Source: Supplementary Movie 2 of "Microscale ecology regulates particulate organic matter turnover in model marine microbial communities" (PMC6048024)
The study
The authors use marine bacteria isolated from chitin microparticles in coastal seawater, alone or in two-strain communities, and follow single particles by time-lapse microscopy to ask how community composition affects what happens to the particle.

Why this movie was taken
It is part of the basic description of single-strain incubations. One chitin magnetic hydrogel bead sits at the bottom of a 96-well plate in minimal medium, with the bead as the only carbon source, and with strain vsple1A01 (Vibrio splendidus clade), an isolate that can grow on chitin. The inoculum in this set of experiments was about 500,000 cells per ml. Single panel, phase contrast, 20x objective, no fluorescent marker; focus was set by hand on the largest cross-section. The experiment was imaged every 2 h; the movie has 29 frames, with a clock in hours (0 to 168 h). Scale bar 100 µm.

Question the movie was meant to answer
Does the size or appearance of the particle change during incubation with this strain, and if so, when and how?

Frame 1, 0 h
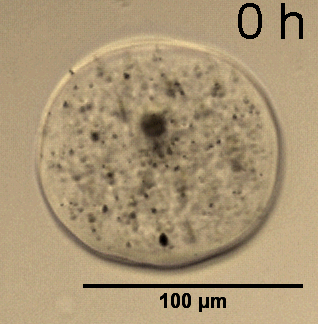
The system is a single chitin hydrogel bead, the only food available, and a clonal population of Vibrio splendidus-clade bacteria suspended around it. Chitin is a polymer of N-acetylglucosamine, too large to cross a cell envelope. In other marine vibrios, extracellular chitinases cut it into soluble oligosaccharides, which are imported through an outer-membrane chitoporin (PMC5768706). A V. splendidus isolate named 1A01, apparently this strain, is known as an early colonizer of chitin particles that secretes such enzymes (PMC10134806). Growth therefore depends on enough cells and enzyme gathering at the gel, and the bead should lose mass only once hydrolysis has cut enough of its network. The week-long series tests whether and when that happens, and whether the bead erodes from its surface or weakens throughout.

At 0 h the bead appears undegraded: it is about 110 µm across, nearly round, with a smooth, continuous, sharply refracting edge and no pits or fraying. The dark grains scattered through the gel are probably embedded magnetic material rather than bacteria; they can serve as internal landmarks for shrinkage or collapse. No cell layer is recognisable on the surface, as expected at this inoculum: a bead-sized volume of medium holds on average less than one cell, so colonists must arrive from the surrounding liquid. Single attached cells could be missed at 20x.

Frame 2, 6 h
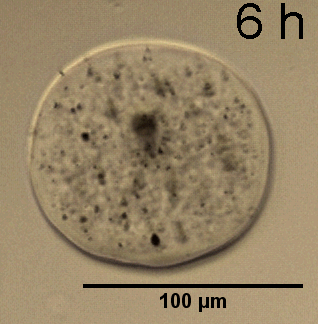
The bead has not measurably degraded in the first 6 h. It is still about 110 µm across with the same smooth, unbroken edge, and the embedded grains keep their spacing to one another and to the rim. The whole bead has shifted slightly as a rigid body, and some grains look darker or softer only because the focal plane differs. The fixed spacing supports the earlier reading that the grains are held in the gel, and argues that the chitin network is neither shrinking nor loosening enough to let them move.

This does not mean the bacteria are inactive. At this stage cells are probably still encountering the bead, attaching and inducing chitinases, as other chitin-degrading vibrios do when they sense chitin oligosaccharides. Early cuts could also leave a crosslinked gel mechanically intact. No cell layer or microcolony is recognisable on the surface, so colonisation, if under way, remains too sparse to see here.

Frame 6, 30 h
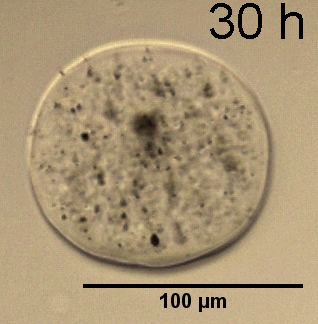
The chitin gel is still intact after 30 h, so the bacteria have not yet cut enough crosslinked chains to shrink or loosen it. The bead remains about 110 µm across with an unbroken edge, and the larger grains keep their positions relative to one another and to the rim. Both surface erosion and internal softening therefore remain below what this view can detect.

A full day is long compared with the doubling time of well-fed vibrios, so this delay probably reflects scarce cells and enzyme at the bead, with growth limited by how slowly soluble sugars are released and how much diffuses away. On colloidal chitin, a Vibrio isolate also named 1A01 binds only sparsely, and diffusive loss of N-acetylglucosamine makes its early growth depend strongly on starting cell density (PMC12799147); the same feedback could operate here. The fine mottling over the gel has changed slightly, with a few small refractile spots near the central dark clump. These could be early cell clusters, but a small focus difference would look the same.

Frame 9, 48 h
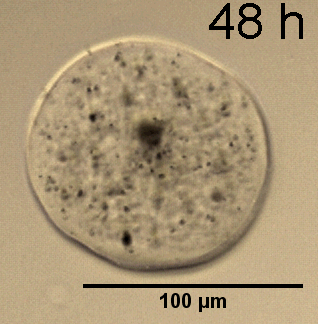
The bacteria have still not visibly degraded the bead at 48 h, although the whole particle has turned. The larger grains move together clockwise by roughly 20°, mostly in the last 6 h, and a rim speck and the shallow flat in the outline move with them. The now more obvious dent is therefore probably that flat seen from a new angle rather than a fresh erosion pit. The two darkest grains away from the centre keep almost the same separation, and the bead is still about 110 µm across. Small changes in other spacings and in grain sharpness suggest a slight tilt. The network thus still holds the grains like a solid.

The bead lies loose in the well, so fluid motion or plate handling probably rolled it; cell pushing cannot be excluded, but nothing here shows it. The small spots noted near the clump at 30 h have not become a recognisable colony, which weakens the cell-cluster reading. Attachment and limited chain cutting could still be under way unseen.

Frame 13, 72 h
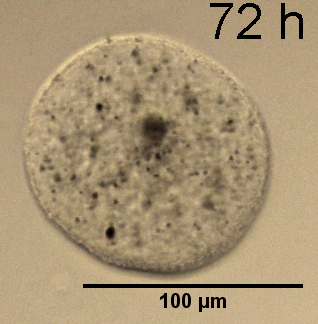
The bacteria now appear to be colonising the bead surface, the first change here that looks biological rather than mechanical. From about 60 h the once-smooth rim turns finely granular, faintly at first along the lower edge. By 72 h the texture is coarser and runs around nearly the whole circumference. The steady build-up argues against a momentary focus error. Grains about the size of a bacterium suggest a thin, patchy layer of attached cells, though shallow enzymatic roughening could look similar and may accompany it.

The gel beneath still holds: the two dark off-centre grains keep their separation while the bead turns roughly another 10° clockwise, mostly after 66 h. The outline widens by perhaps 1–2%, near the measurement limit, so a cell-thick coat fits better than swelling of the network, but only weakly. Surface cells probably now capture more of the sugar their chitinases release, which would speed growth, yet no mass loss is visible.

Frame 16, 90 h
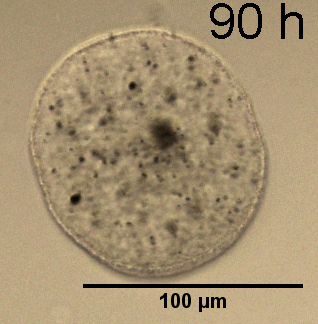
The bacterial population still has not measurably consumed the bead at 90 h, but the probable surface coat persists. A fine, beaded line now follows nearly the whole margin, with a thin granular band between it and the outer edge along the lower side. A sparse attached layer fits this, as does shallow roughening by chitinases; focus affects how crisp the line looks, so I would not read it as thickening.

The gel core remains a solid network. The two dark off-centre grains keep their separation within about 1%, and mean diameter stays near 110 µm, so the slight widening noted at 72 h has not continued, which argues against progressive swelling. After holding still until 78 h, the bead turns clockwise by about 30° in two similar steps, carrying its rim specks along. Fluid motion or handling probably still explains this.

A faint blurred wisp outside the upper edge could be a loose cell cluster or drifting debris. Any hydrolysis so far probably feeds surface cells without cutting enough crosslinked chains to release the gel.

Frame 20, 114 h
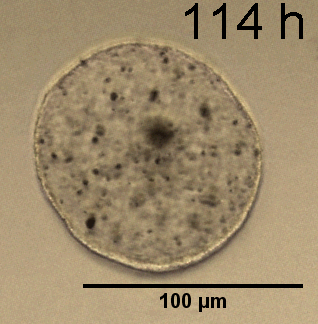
The bacteria now appear to be consuming the bead, and from the outside inward. Mean diameter falls from about 110 to 105 µm, roughly 10–15% of the volume if the bead is near-spherical. The outline barely draws in by 102 h, close to the measurement limit, and clearly by 108–114 h, including steps in which the bead does not turn, so a new viewing angle cannot explain all the loss.

Grains throughout the gel keep their spacing within about 1–2%, whereas uniform contraction would bring them 4–5% closer. Instead the margin approaches them by roughly 2–3 µm. Chitinases acting at the surface are therefore likely dissolving the outermost chains while the core network holds, feeding cells that then release more enzyme. Over the same interval the beaded rim line becomes stronger and more continuous around most of the bead, while the grains inside gain no contrast, so a general focus change does not explain it. Denser attached cells, a more deeply etched surface, or both would fit.

The bead turns about 16° counterclockwise between 102 and 108 h, reversing its earlier direction, which favours passive rolling over steady bacterial propulsion.

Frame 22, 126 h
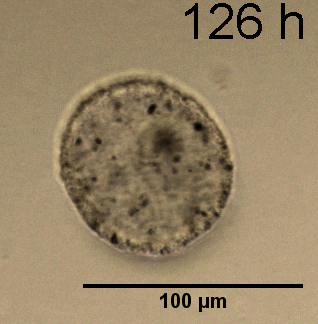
The bacteria are now consuming the bead rapidly. Its diameter falls from about 105 to 91 µm by 120 h and to 80 µm by 126 h, leaving roughly 40% of the original volume if near-spherical. This is too large to be a focal effect. The edge retreats at about 1 µm per hour in both steps, several times faster than before 114 h, as expected if a now well-colonised surface loses chitin steadily per unit area.

Up to 120 h, the inner grains keep their spacing within about 1% while the diameter drops by more than a tenth and the margin reaches outer grains, so this step is almost entirely surface erosion. From 120 to 126 h, the grains that can be matched draw about 5% closer while the diameter falls 12%, so the core may be starting to contract, although out-of-plane rolling would look similar. "The core holds" is therefore less secure.

A coarse, dark granular band now lines the rim. It probably mixes attached cells with magnetic grains left behind as their gel dissolves; phase contrast cannot separate them.

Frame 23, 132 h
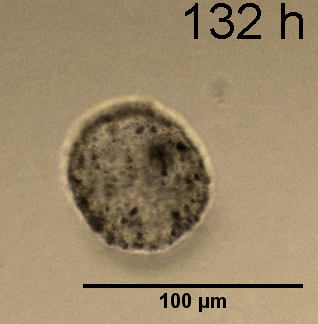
The bacteria keep consuming the bead from its surface, and the core is now giving way too. Mean diameter falls from about 80 to 66 µm, leaving roughly 20–25% of the original volume if near-spherical, still at about 1 µm of radius per hour.

Matched grains move about 10% closer, in all directions and with almost no rotation. Rolling would not shorten spacings in all directions like this, so a purely surface-eroding, "core holds" picture no longer fits this late phase. Yet the diameter falls by 17–18%, more than the grains converge, so the margin is still overtaking grains: erosion and contraction run together. Chitinases have probably penetrated the weakened network, whose remaining chains pull together as chitin and water leave. Alternatively, many of these grains may lie on the upper and lower surfaces and ride inward as those erode.

The gel looks darker and more crowded, with a thicker granular rim, as expected if indigestible magnetic grains concentrate in less chitin. Attached cells may contribute, although the blurred upper margin partly reflects focus.

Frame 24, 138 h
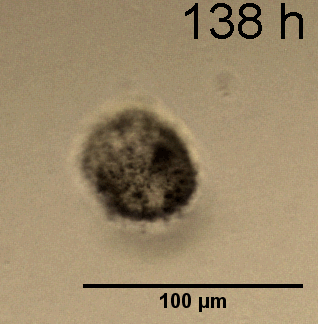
The bacteria are still shrinking the bead at full pace. Mean diameter falls from about 66 to 52 µm, leaving an envelope of roughly 10% of the original volume if near-spherical. The radius still shrinks at slightly over 1 µm per hour on average over these 6 h. Because the indigestible grains are packed into what is left, this outer size does not tell how much chitin remains.

The network probably keeps collapsing as it is digested. The central clump and the lower grains that I can tentatively match seem to move roughly 20–30% closer, comparable to the 21% fall in diameter, but the grain pattern has changed so much that this match is weak. It would fit contraction throughout, though grains riding inward on eroding upper and lower surfaces remain possible. The same grains crowded into less gel would explain most of the darkening, with attached cells perhaps adding to it.

The margin is losing its integrity: the lower edge is now ragged, with small tufts and a few specks just outside. These are probably loosened gel, freed grains or cell clusters, which phase contrast cannot separate. The soft upper-left margin is partly out of focus.

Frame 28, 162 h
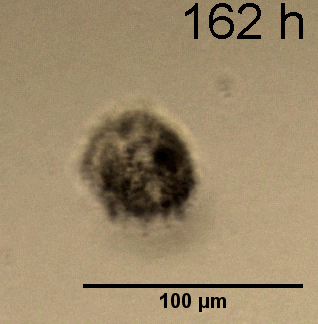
The particle has abruptly stopped shrinking. Its outer size stays about 50–53 µm across from 138 to 162 h, although the earlier rate would have nearly erased it, and the break comes within the first 6 h. The accessible chitin has probably run out, leaving a compacted residue of indigestible magnetic grains, cells and perhaps resistant crosslinked gel. A failing population, through starvation, another exhausted nutrient or enzyme loss, could also stop erosion; phase contrast cannot exclude this.

Inside this fixed outline the residue still settles a little. The paler gap draws toward the large dark clump, from about 19 to 17 µm apart, and the lower half moves inward and upward, most of it in the first 6–12 h and then more slowly. Overall the grains come roughly 5% closer. Remaining gel may therefore still be losing chitin or compacting, although a slow tilt could contribute. The tufts and specks along the lower edge stay where they were while the body draws away from them, which is partly why the tufts look more distinct by 144 h; some may be stuck to the well floor. The residue thus coheres and compacts rather than breaking up. The fine grains merge into coarser dark patches, through this compaction or softer focus. Cell dispersal is not visible.

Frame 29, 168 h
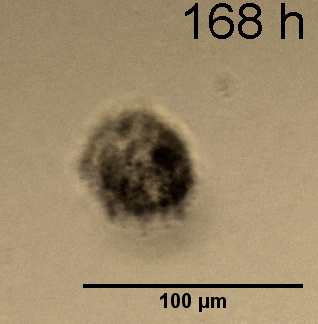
The bacteria produce no further visible loss of the particle in the last 6 h, so it ends the week as a residue about 50–53 µm across, its outer size unchanged for 30 h. The large dark clump, the paler gap below it and the lower-edge tufts keep their arrangement to within about 1% over this step, so the slow inward settling seen earlier has nearly ceased. Whatever binds the grains, whether leftover crosslinked gel, cell matrix or the grains themselves, is not visibly weakening. Two small grains near the middle look more distinct while neighbouring patches blur; such changes fit focus.

Over the whole series, this strain took roughly 100 h before measurable loss, after probable colonisation from about 60 h. It then shrank the bead rapidly from about 114 to 138 h, first almost entirely from the surface and later with apparent contraction of the core as well. Depletion of accessible chitin remains the likeliest reason for the stop, but cell failure or another limiting nutrient is not excluded.

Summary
Chitin is too large for bacteria to import, so chitin-degrading vibrios cut it outside the cell with chitinases and take up the oligosaccharides. Here, the only carbon source was one crosslinked chitin bead carrying probable magnetic grains. For about 100 h the bead stayed near 110 µm across; its grains kept their spacing while it rolled passively, so the network remained solid. From about 60 h a granular coat, probably attached cells with possible surface roughening, spread around the rim, and it grew more pronounced from 96 h. Slow surface loss became measurable by 102–114 h (to about 105 µm). Between 114 and 138 h the diameter halved to about 52 µm, the radius shrinking at roughly 1 µm per hour. Until 120 h the margin overtook grains whose spacing stayed fixed, indicating surface erosion; by 126–132 h grains also drew together, by about 5% and then 10%, suggesting that contraction joined erosion. Shrinkage then stopped abruptly, leaving a dark, ragged residue of constant outer size to 168 h, probably because accessible chitin ran out; its interior settled inward by several per cent more. Cells, enzymes and sugars were not directly visible.

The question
Yes: this particle changes in both size and appearance during incubation with the strain, and the movie answers that part clearly. Frames from 0 to 90 h show essentially no size change, with surface granularity appearing from 60–72 h. Loss begins around 102–114 h, is rapid in the 120, 126, 132 and 138 h frames, and has ceased by 144 h. The particle ends at about half its starting diameter, darker and ragged. How it happens is only partly answered: surface erosion, later joined by contraction, fits best, but phase contrast cannot separate cells, grains and gel. Attribution to bacterial chitinases is inferred, since this movie includes no cell-free control, and it follows one bead.

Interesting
1. After the long lag, the radius retreats at a nearly constant rate from 114 to 138 h. This could mean a saturated surface removing chitin per unit area, perhaps after a cell-density threshold; on colloidal chitin, a Vibrio isolate also named 1A01 needs enough starting cells to outrun diffusive loss of sugar (PMC12799147). The rate is fairly certain, its cause is not. Vary the inoculum while counting attached cells and measuring chitinase activity.

2. Grains converge late, by about 5% from 120 to 126 h and 10% from 126 to 132 h, although they held their spacing earlier; the margin retreats faster than that throughout. The weakened network may collapse inward, or grains may ride on eroding surfaces. I am moderately confident of the convergence to 132 h, less so to 138 h, and unsure of the mechanism. Confocal tracking of fluorescent beads in labelled chitin would distinguish them.

3. The outline stops shrinking within 6 h, yet the residue coheres for 30 h and its interior settles by several per cent. Chitin may be spent and the grains bound by cell matrix, or resistant gel may remain and still be weakening slowly, while cells fail. The stop is clear, its cause is not. Stain for chitin, matrix and viability, then add fresh cells, purified chitinase or nutrients separately.

